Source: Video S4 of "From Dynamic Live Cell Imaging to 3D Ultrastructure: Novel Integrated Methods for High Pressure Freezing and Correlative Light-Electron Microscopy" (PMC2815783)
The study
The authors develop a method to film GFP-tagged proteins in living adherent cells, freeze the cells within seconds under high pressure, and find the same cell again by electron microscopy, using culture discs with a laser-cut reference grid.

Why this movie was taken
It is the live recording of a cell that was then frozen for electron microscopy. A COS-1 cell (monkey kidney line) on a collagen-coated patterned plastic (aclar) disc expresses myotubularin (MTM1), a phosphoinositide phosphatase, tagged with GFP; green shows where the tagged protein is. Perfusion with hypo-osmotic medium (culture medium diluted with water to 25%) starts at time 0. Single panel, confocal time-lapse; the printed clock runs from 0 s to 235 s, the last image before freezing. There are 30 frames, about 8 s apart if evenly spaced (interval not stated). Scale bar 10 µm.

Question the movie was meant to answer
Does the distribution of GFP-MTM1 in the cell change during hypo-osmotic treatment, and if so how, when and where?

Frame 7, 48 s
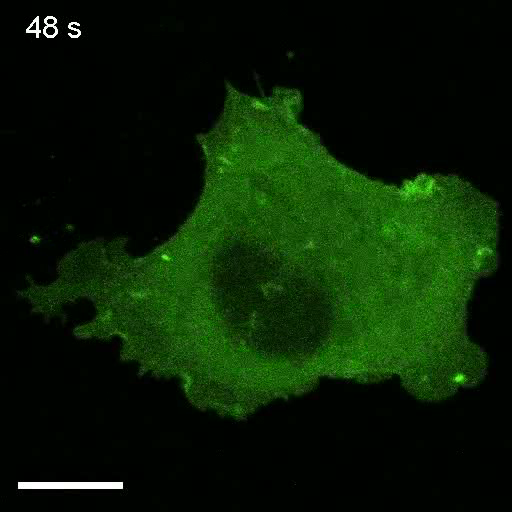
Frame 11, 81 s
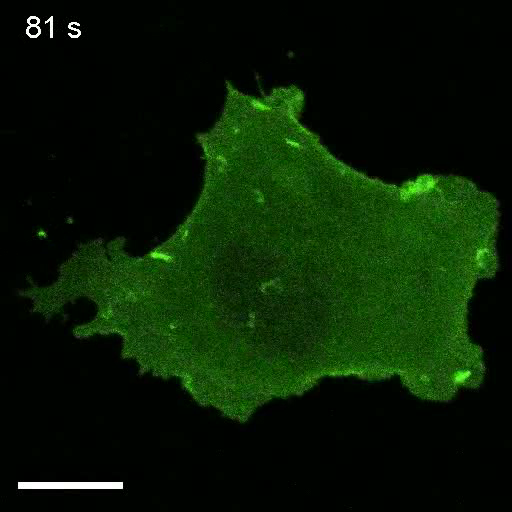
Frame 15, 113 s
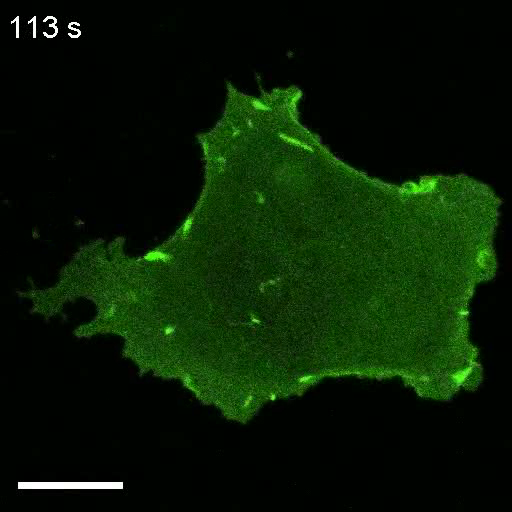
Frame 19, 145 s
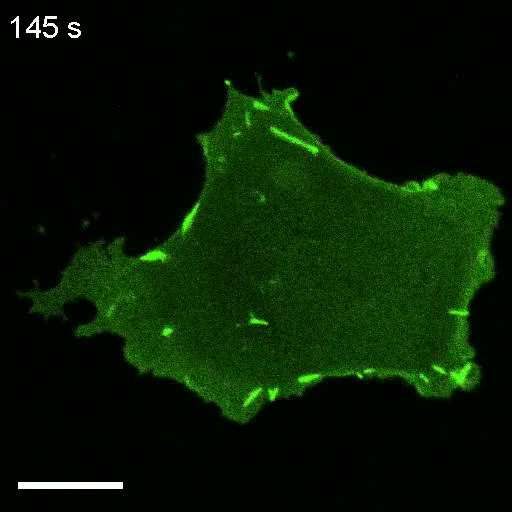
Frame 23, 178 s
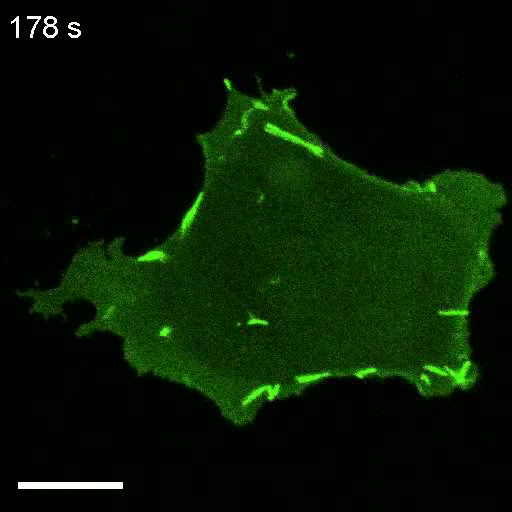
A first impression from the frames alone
Straight structures survive and grow while curved or irregular ones fade, as in coarsening. Seen: between about 64 and 113 s many shapes carry GFP-MTM1. Later the loops by the broad lamella shrink to a compact spot, the crescent and the curved nuclear marking fade, the interior spot dwindles, and the curved line in the protrusion loses its middle. Over the same period most straight rods lengthen. The notes describe several of these losses singly but not as one rule. Inference: MTM1 may exchange through the cytosol between competing sites, with straight assemblies or flat sheets holding it more tightly, as in Ostwald-like ripening. Structures moving out of focus or local lipid loss could also explain some of the fading.

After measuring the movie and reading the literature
Some folds fade while needles grow; coarsening unsupported
In one swelling cell, a few folded or curved bright patches of tagged myotubularin fade while needles grow, but across all measured sites straightness does not reliably predict which fade, and free protein in the cell is still draining, so a contest between straight and curved sites is not shown.

What is missing comes first: no FRAP, z-stack, ablation or membrane marker exists for this cell, so neither exchange between sites nor membrane smoothing can be tested. All statements concern one cell, with one cell in each of two other movies.

Swelling in dilute medium moves GFP-myotubularin from the cytosol into needles at the plasma membrane. The first reader saw folded or curved marks fade as needles lengthen and proposed coarsening. The fading is real: 5 of 5 named sites end at 0.25-0.56 of peak, and 5 of 5 long rods at 0.90-1.00. Those sites were picked by eye.

The general rule does not hold up. I measured straightness of 20 to 27 sites at two start times and three thresholds. Correlation with survival ran from -0.03 to 0.33, smallest p 0.09. At one start time 8 of 13 straighter and 5 of 12 bent sites fade; at the other it is 5 of 13 and 9 of 13. A weak tendency is possible. Clear exceptions exist: a bent hook grows from a compact site that gains 6.7 to 8.2 fold, and an irregular mark beneath the nucleus becomes a bright triangle.

Coarsening also fits the timing poorly. Cytosolic signal is still falling at the end, and summed site signal still rises. The fading sites lose too little to be the main supply, to order of magnitude.

In Video S2 bent, zigzag needles persist and join end to end, though it has few folds. In Video S3 two rings hold most of their signal while needles multiply; one slips from 30.8k to 25.9k in the second cycle, which leans the reader's way.

My reading, about 55%, is two kinds of site: needles fed by the cytosol, and membrane relief that dims as the cell swells and free protein falls. Against it, two interior marks fall faster than the cytosol, and signal present before swelling does not significantly predict fading. Section change matters, since the nuclear outline vanishes by 113 s; a growing triangle 3.4 micrometres from a fading mark argues only against global defocus.

The source paper reports needle onset, growth and reversal; Fig 3D shows this cell without comment on lost sites in the passages read. Figs S4 and S5 show bent processes and gold on undulating membrane. Nothing on competing shapes was found in print. What remains is a small, plausible side observation: some sites fade, cause unknown.

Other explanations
A. Ripening-like transfer from curved to straight sites (about 12%). For: named folds fall while rods rise; straightness leans the expected way in 3 of 6 splits, best rho 0.33, p 0.09. Against: 8/13 straighter v 5/12 bent sites fade in another split; falling pool, rising total, small donor budget; a growing hook; S3 rings hold as needles multiply. A weaker form, in which a falling pool lets weak sites unbind, is not excluded and overlaps with the best explanation.
B. Change of focus or section as main cause (about 20%). For: the nuclear outline vanishes by 113 s, and there is no z-stack. Against global defocus: the triangle about 35 px (3.4 micrometres) away grows in the same frames. Local height change is not excluded.
C. Local phosphoinositide loss (about 8%). Untested; no lipid marker.
D. Bleaching alone (about 5%). May lower every site; cannot explain neighbours that rise.

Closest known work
Nearest opened: PMC2815783 (the source): same cell, same needle growth and reversal. Left as new: only that five named non-needle sites fade in this one cell, and that shape is not a reliable predictor. PMC1262761 (opened, passages): a GFP S-layer fusion makes needle-like assemblies in yeast and, in HeLa, fluorescence confined to filaments; similar depletion into ordered assemblies, different protein, no osmotic trigger, no competing sites followed in the passages read. PMC11006906 (opened by keyword, no match): no help. Abstracts only: PMC5552771 (hypo-osmotic flattening of caveolae, a smaller-scale precedent for smoothing), PMC13643503 (nuclear clusters that resist coarsening, analogy). No paper found on curved versus straight MTM1 sites; the search covers only open titles and abstracts.

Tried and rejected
Eccentricity as straightness: poor measure, replaced by skeleton straightness. First segmentation merged margin rims, not used. The hook ROI that gave a tenfold rise overlaps the top rod; replaced by the compact-site mask, 6.7-8.2 fold. S2 tracking, 209 merges, 89 vanishings, 249 births or splits: near-threshold objects dominate, so dissolution cannot be excluded or counted. S2 objects 82 to 48 while skeleton length rises 1141 to 2066 from 60 to 240 s, with visible end-to-end joining; later length is about 2000-2100 while summed signal falls 371k to 289k, so bleaching or loss is not separated. S3: small ring 31k to 31k over frames 14-19 while needle pixels go 1281 to 3114, then falls to 8.7k by frame 24 after wash begins at frame 19. Cycle two, frames 55-64: small ring 30.8k to 25.9k, big ring 101k to 93k, needle pixels 4458 to 6100. That slight fall agrees with the reader; where wash begins in this cycle was not checked frame by frame.

